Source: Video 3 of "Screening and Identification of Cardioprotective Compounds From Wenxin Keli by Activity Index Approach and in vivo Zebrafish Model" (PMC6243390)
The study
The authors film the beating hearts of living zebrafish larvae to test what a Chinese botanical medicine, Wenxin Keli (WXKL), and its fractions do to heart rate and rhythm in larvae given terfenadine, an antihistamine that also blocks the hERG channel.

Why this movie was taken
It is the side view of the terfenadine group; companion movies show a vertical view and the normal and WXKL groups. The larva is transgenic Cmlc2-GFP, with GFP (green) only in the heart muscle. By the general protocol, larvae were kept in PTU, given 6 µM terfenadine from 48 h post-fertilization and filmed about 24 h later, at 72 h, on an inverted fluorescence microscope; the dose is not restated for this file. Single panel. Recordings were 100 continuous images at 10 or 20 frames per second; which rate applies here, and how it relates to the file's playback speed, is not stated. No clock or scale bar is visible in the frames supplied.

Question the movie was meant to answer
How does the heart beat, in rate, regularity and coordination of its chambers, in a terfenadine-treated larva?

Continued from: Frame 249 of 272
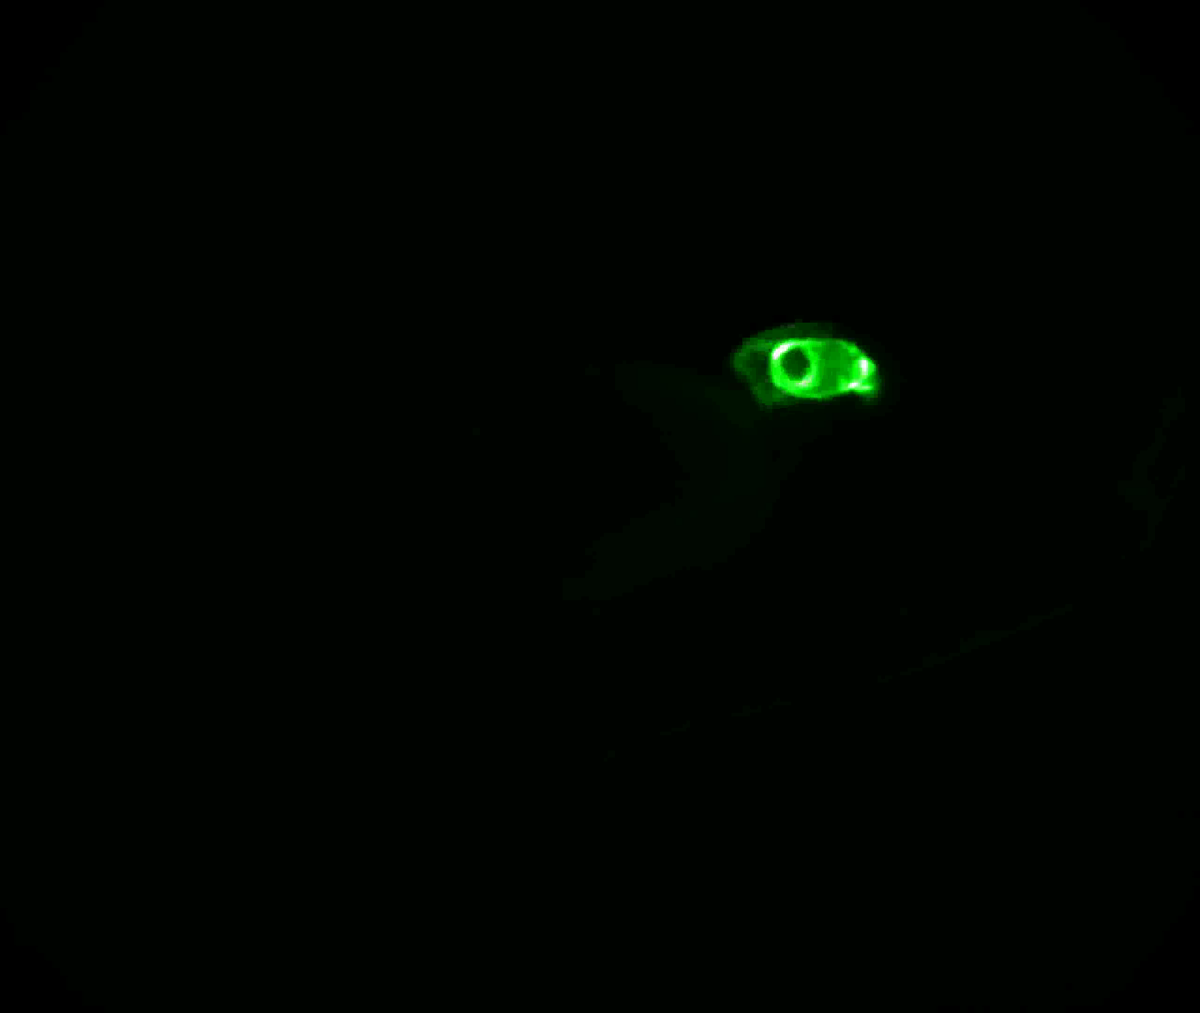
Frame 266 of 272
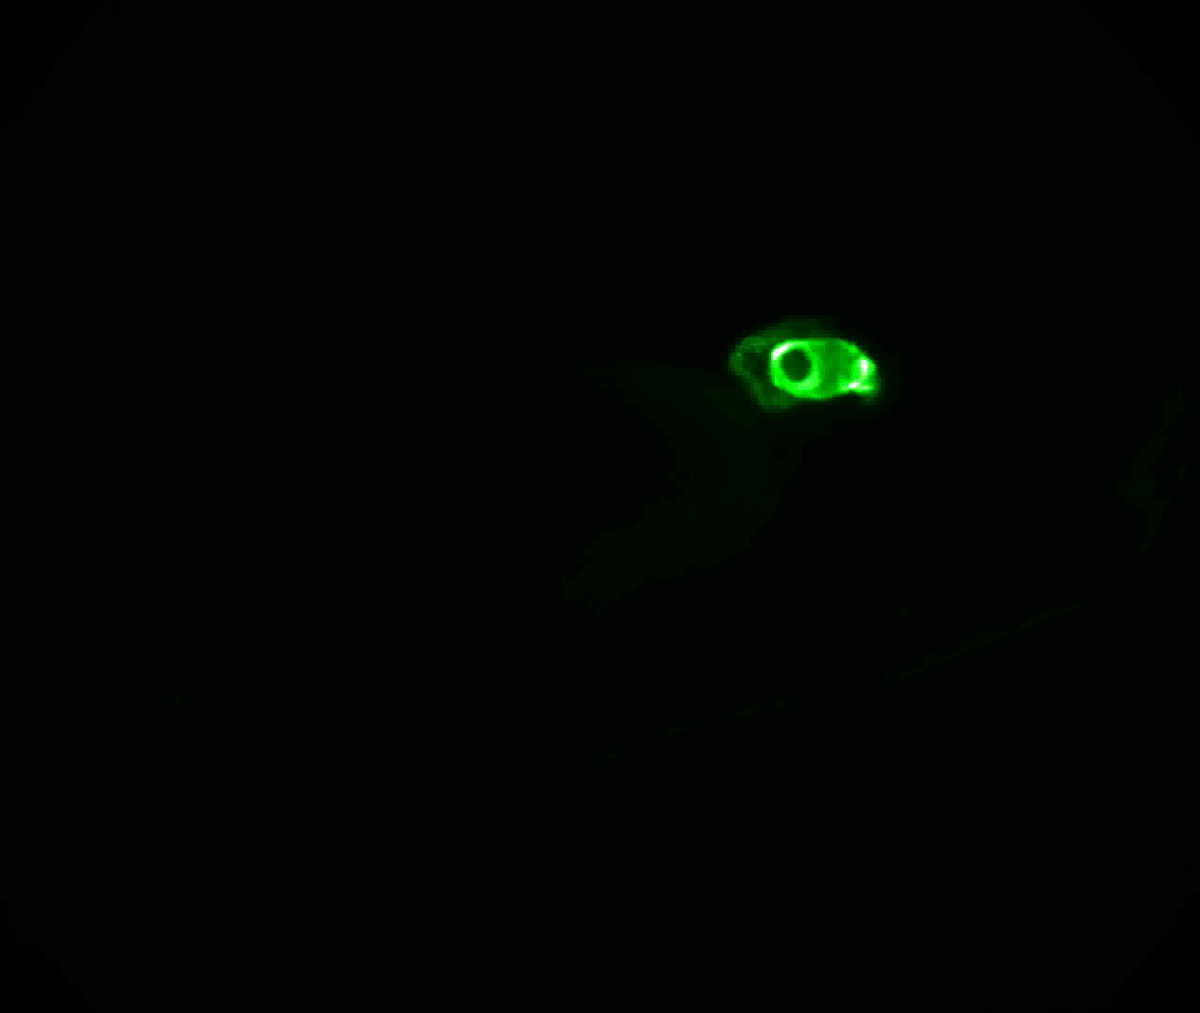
The atrium relaxes and refills after its contraction at 246, and the ventricle still does not answer. The free tip, underside and finally the lagging roof move outward, mostly by about frame 257, and the cavity clears as venous blood stretches the thin muscle. Little changes after that: the atrium is full and has entered the long rest that also followed the beats at 51, 117 and 183.

The ventricle's outline, middle and bunched outflow end barely change. The earlier shallow squeezes unfolded over several frames, about three captured images after the atrial beat, and the coverage here is close enough that a similar beat should have shown. The impulse at 246 was therefore missed, completing a fourth group of three atrial beats with one ventricular beat. Prolonged refractoriness from delayed repolarization would explain this 3:1 pattern, but so would failed atrioventricular conduction.

The ring reopens and its lower rim dims as the atrium fills, again tracking the atrium rather than ventricular ejection.

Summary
The larval heart works as two pumps in series. The thin atrium fills from the veins, contracts and loads the thicker ventricle, which should answer each atrial impulse after a delay at the atrioventricular canal.

Here the Cmlc2-GFP atrium contracts twelve times, in four groups of three: near frames 15, 29, 51; 81, 95, 117; 147, 161, 183; and 210, 225, 246. The ventricle answers only the first of each three. It distends at 18, 84, 150 and 213, then squeezes from 23, 89, 155 and 218, and otherwise stays small through the next two atrial beats and the pause that follows.

Delayed repolarization from hERG block could leave ventricular muscle contracted and refractory in this way; failed conduction through the canal is an alternative. The cycles are similar but not replayed: captured images follow one steady cadence throughout, matching images are not identical, and the resting label fades slowly across the movie.

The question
Coordination: when a beat is conducted the chambers alternate normally, with the squeeze about three captured images after the atrial contraction begins. Two of every three atrial beats go unanswered, so this is a 3:1 atrioventricular block in all four cycles, rather than the 2:1 block usually reported for terfenadine and other hERG blockers [PMC7844309].

Regularity: ventricular filling recurs at 66, 66 and 63 frames, so the ventricle is slow but regular. The atrium is irregular within each cycle, with intervals near 14, 20–22 and 30 frames, in a pattern that repeats.

Rate: each image is held about 2.75 file frames. The companion normal side view beats about every 10.6 frames, so if both were filmed at the same rate this ventricle beats about six times more slowly, and the atrium on average about half as fast. At 10 images per second that is roughly 25 ventricular and 75 atrial beats per minute against about 155 in the normal larva; at 20, all double. The lower rate puts the normal larva nearer a reported 170 per minute at three days [PMC8533351]. One treated larva cannot by itself attribute the pattern to terfenadine.

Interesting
First, the ventricle stays small through two strong atrial beats per cycle. In other terfenadine-treated larvae it remained contracted during missed beats, read as a prolonged refractory plateau [PMC8533351]. I am confident of the state, less so of the cause, since an unexcited, poorly filled ventricle could look alike. Simultaneous voltage and calcium imaging, with blood-cell tracking, would separate them.

Second, the atrium's second beat always comes early, just after the ventricular squeeze. It could be the impulse returning from the ventricle, an extra atrial beat, or an uneven pacemaker. The timing is secure, the origin is a guess; voltage mapping of the direction of spread would decide.

Third, the squeezes are shallow: the ventricle's length and height each fall by about 5–6% and its projected area by about a tenth, against about a quarter for the heart outline in the normal side view. Channel block might weaken the muscle, but larvae, orientation and outlining differ and peak systole may be missed, so confidence is low to moderate. Fast light-sheet volumes with untreated controls would test it.

Fourth, the ring's opening narrows with atrial contractions and also as the ventricle distends, so it is probably not the main ventricular lumen. It could be atrioventricular muscle or a tilted fold; a canal or endocardial marker in three dimensions would decide.

